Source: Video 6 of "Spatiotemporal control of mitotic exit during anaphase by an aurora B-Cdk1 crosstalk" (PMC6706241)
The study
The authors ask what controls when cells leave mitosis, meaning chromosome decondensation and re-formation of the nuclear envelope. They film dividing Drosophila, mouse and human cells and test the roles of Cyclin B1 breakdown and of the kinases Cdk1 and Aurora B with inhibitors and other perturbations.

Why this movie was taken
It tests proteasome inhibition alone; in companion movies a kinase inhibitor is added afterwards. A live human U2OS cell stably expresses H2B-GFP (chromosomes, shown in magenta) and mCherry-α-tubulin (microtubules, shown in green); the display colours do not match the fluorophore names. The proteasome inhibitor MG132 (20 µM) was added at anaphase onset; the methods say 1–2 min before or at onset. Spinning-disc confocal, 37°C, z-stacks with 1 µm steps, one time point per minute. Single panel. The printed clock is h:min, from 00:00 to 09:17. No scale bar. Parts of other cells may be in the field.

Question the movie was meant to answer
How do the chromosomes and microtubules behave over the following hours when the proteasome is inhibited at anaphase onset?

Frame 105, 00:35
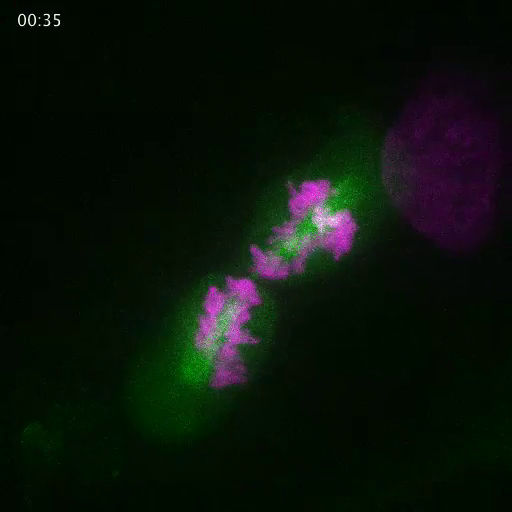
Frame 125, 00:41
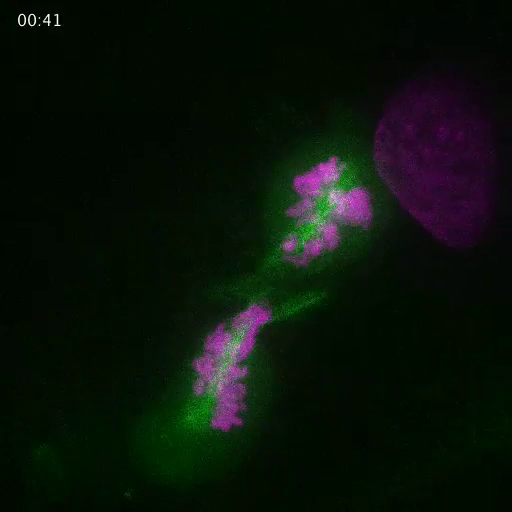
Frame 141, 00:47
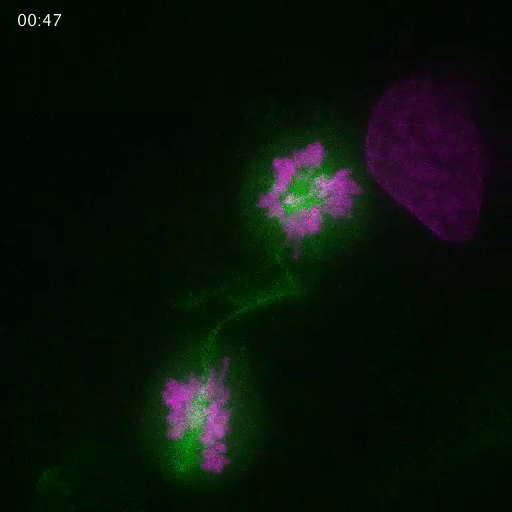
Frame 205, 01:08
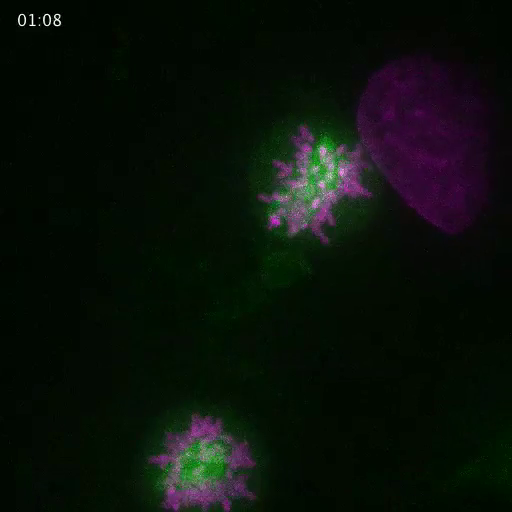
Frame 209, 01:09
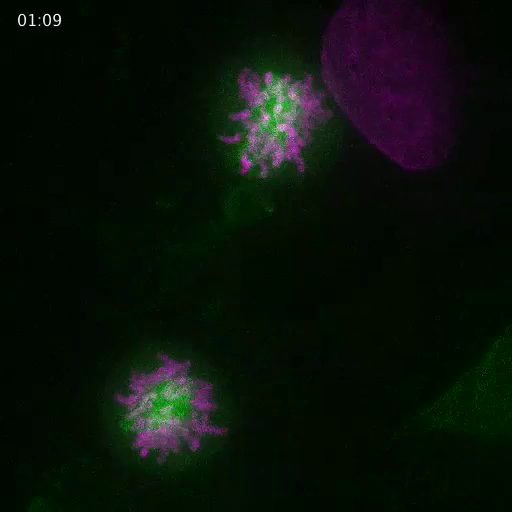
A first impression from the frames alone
Clumped anaphase chromatids separate again into individual rods. Frames: H2B-GFP forms fused, lumpy blocks from 00:32 to 00:48, then slender separate arms by 01:04-01:08 in both daughters. Known: during normal exit chromosomes cluster as Ki-67 changes from keeping them apart to holding them together, linked to falling Cdk1 phosphorylation. Inference: the daughters may begin the clustering step and then undo it, making chromosome spacing a readout of a dip and recovery in Cdk1 activity. This differs from merely staying condensed.

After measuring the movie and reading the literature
Clumped daughter chromosomes come apart again
In one human cell that divided with its protein-disposal machinery blocked, both daughters held their chromosomes in a few smooth lumps for about 25 minutes, and then the lumps came apart into individual rods just after the microtubules rearranged.

The tests that would settle the cause, a Cdk1 or Cyclin B1 signal, Ki-67, and removal of microtubules during the lumpy stage, cannot be run on this movie. One test that could be run went partly against the first reader: microtubules change before chromosomes.

What is seen: in one U2OS cell, 2 of 2 daughters keep their chromosomes as a few smooth lumps from about 00:28 to 00:52 and then resolve them into rods. Top texture is flat at 0.085-0.090 until 52 min and 0.145 by 58-64; the bottom follows later and more weakly, partly clipped by the frame. The daughters differ within one frame and the top stays end-on, so display or rotation alone does not explain it. Fine detail and texture rise together, so a small focus share is possible. Texture was already low in metaphase and early anaphase: separation is measured, a new clumping step is not.

What surrounds it: the cell makes a midzone, furrows and thins its bridge. The lower daughter elongates (1.05 to 1.67) and partly re-rounds (1.29); the upper changes little. The narrow axis of the microtubule array widens from about 6 to 10 px (top) and 5 to 10 px (bottom) between 40 and 54 min, before texture rises in both. So the new array may simply spread crowded chromatids. A recovery of Cdk1 upstream of both would give the same order.

Controls: in Video 10 (1 cell) chromosomes are rods throughout until a Cdk1 inhibitor turns them into similar lumps. Low Cdk1 is therefore enough for the look, not shown to be its cause here. Video 8 is weak and confounded. Clear repeats: 0 of 2.

The paper reports the reversal, and Fig. 4a jumps over the lumpy stage. Its Cyclin B1 curves dip and recover: Fig. 6f to about 0.6, then 0.9; Fig. 3e to about 0.35 near three hours, then about 0.5. Both recover far more slowly than this ten-minute event, which counts against a direct readout.

Nearest opened paper: the source itself. Left as new is a described intermediate in one cell. The Ki-67 review supplies the forward step; two key papers were unavailable. I rate this a small new case of known mitotic reversal. Microtubule depolymerisation during the lumps would decide: rods forming without microtubules would favour a change in the chromosome surface.

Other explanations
1. Microtubule packing (about 45%; may be the proximate cause within a reversal): chromatids crowded along one narrow bundle look fused and are spread when the array widens. For: the narrow axis of the array (weighted SD) widens before texture rises in both daughters: top 6.2 px at 40 min, 8.4 at 44, 10.2 at 52, texture rising from 52-54; bottom 5.1 at 44, 9.5 at 52, 10.4 at 54, texture rising from 58-60. Arrays in Videos 8 and 10 are 8-13 px and smooth lumps are absent or unclear there. Against: lumps persist about 10 min after broadening begins; RO3306 lumps look alike; within other movies the width-texture correlation is inconsistent (0.56, 0.43, -0.46, -0.38). A shared upstream Cdk1 rise would give the same order, so order alone does not decide.
2. Ordinary late-anaphase compaction that relaxes with Cdk1 flat (about 15%). For: no texture fall precedes the rise. Against: one daughter elongates and re-rounds.
3. Projection, focus or compression alone (about 5%). For: high-frequency signal co-varies. Against: daughters differ in the same frame.
4. Late drug action sets how far exit went before the block; Methods say addition 1-2 min after onset has no effect. Not testable here.

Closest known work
PMC6706241 (opened): nearest. Same: reversal after MG132 with new spindles around individual chromatids. Left as new: the lumpy stage, its 10-min resolution, and its coming after microtubule broadening, in 1 cell.
PMC8786303 (opened), Ki-67 review: clustering on Cdk1 inhibition or exit; reverse step not in the passages read.
PMC3969274 (opened), mouse oocytes and embryos: nondegradable cyclin B with Cdk1-resistant separase returns the system to a prometaphase-like state; measures checkpoint, not clustering.
PMC4703885 (abstract only): Cdk1-controlled RepoMan phosphatase switch, called irreversible in early anaphase.
Not readable: Potapova 2006 PMC1513549 and Cuylen-Haering 2020 PMC7666080. The first may already show chromosomes re-separating.

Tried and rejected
Fixed-threshold masks and perimeter complexity: contaminated by the neighbour nucleus. A check returned nothing; rerun as a check. A fall in texture marking the start of clumping: looked for, not found. Which leads, microtubules or chromosomes: microtubules, in 2 of 2 daughters, against a chromosome-first reading. Width-texture correlation is positive in 4 of 4 daughters of Videos 6 and 8 (0.39-0.68) and negative in 2 of 2 of Video 10, so width alone is no general predictor. Video 2 too coarse and Video 5 not comparable. Texture is compared within movies, because noise differs between them.

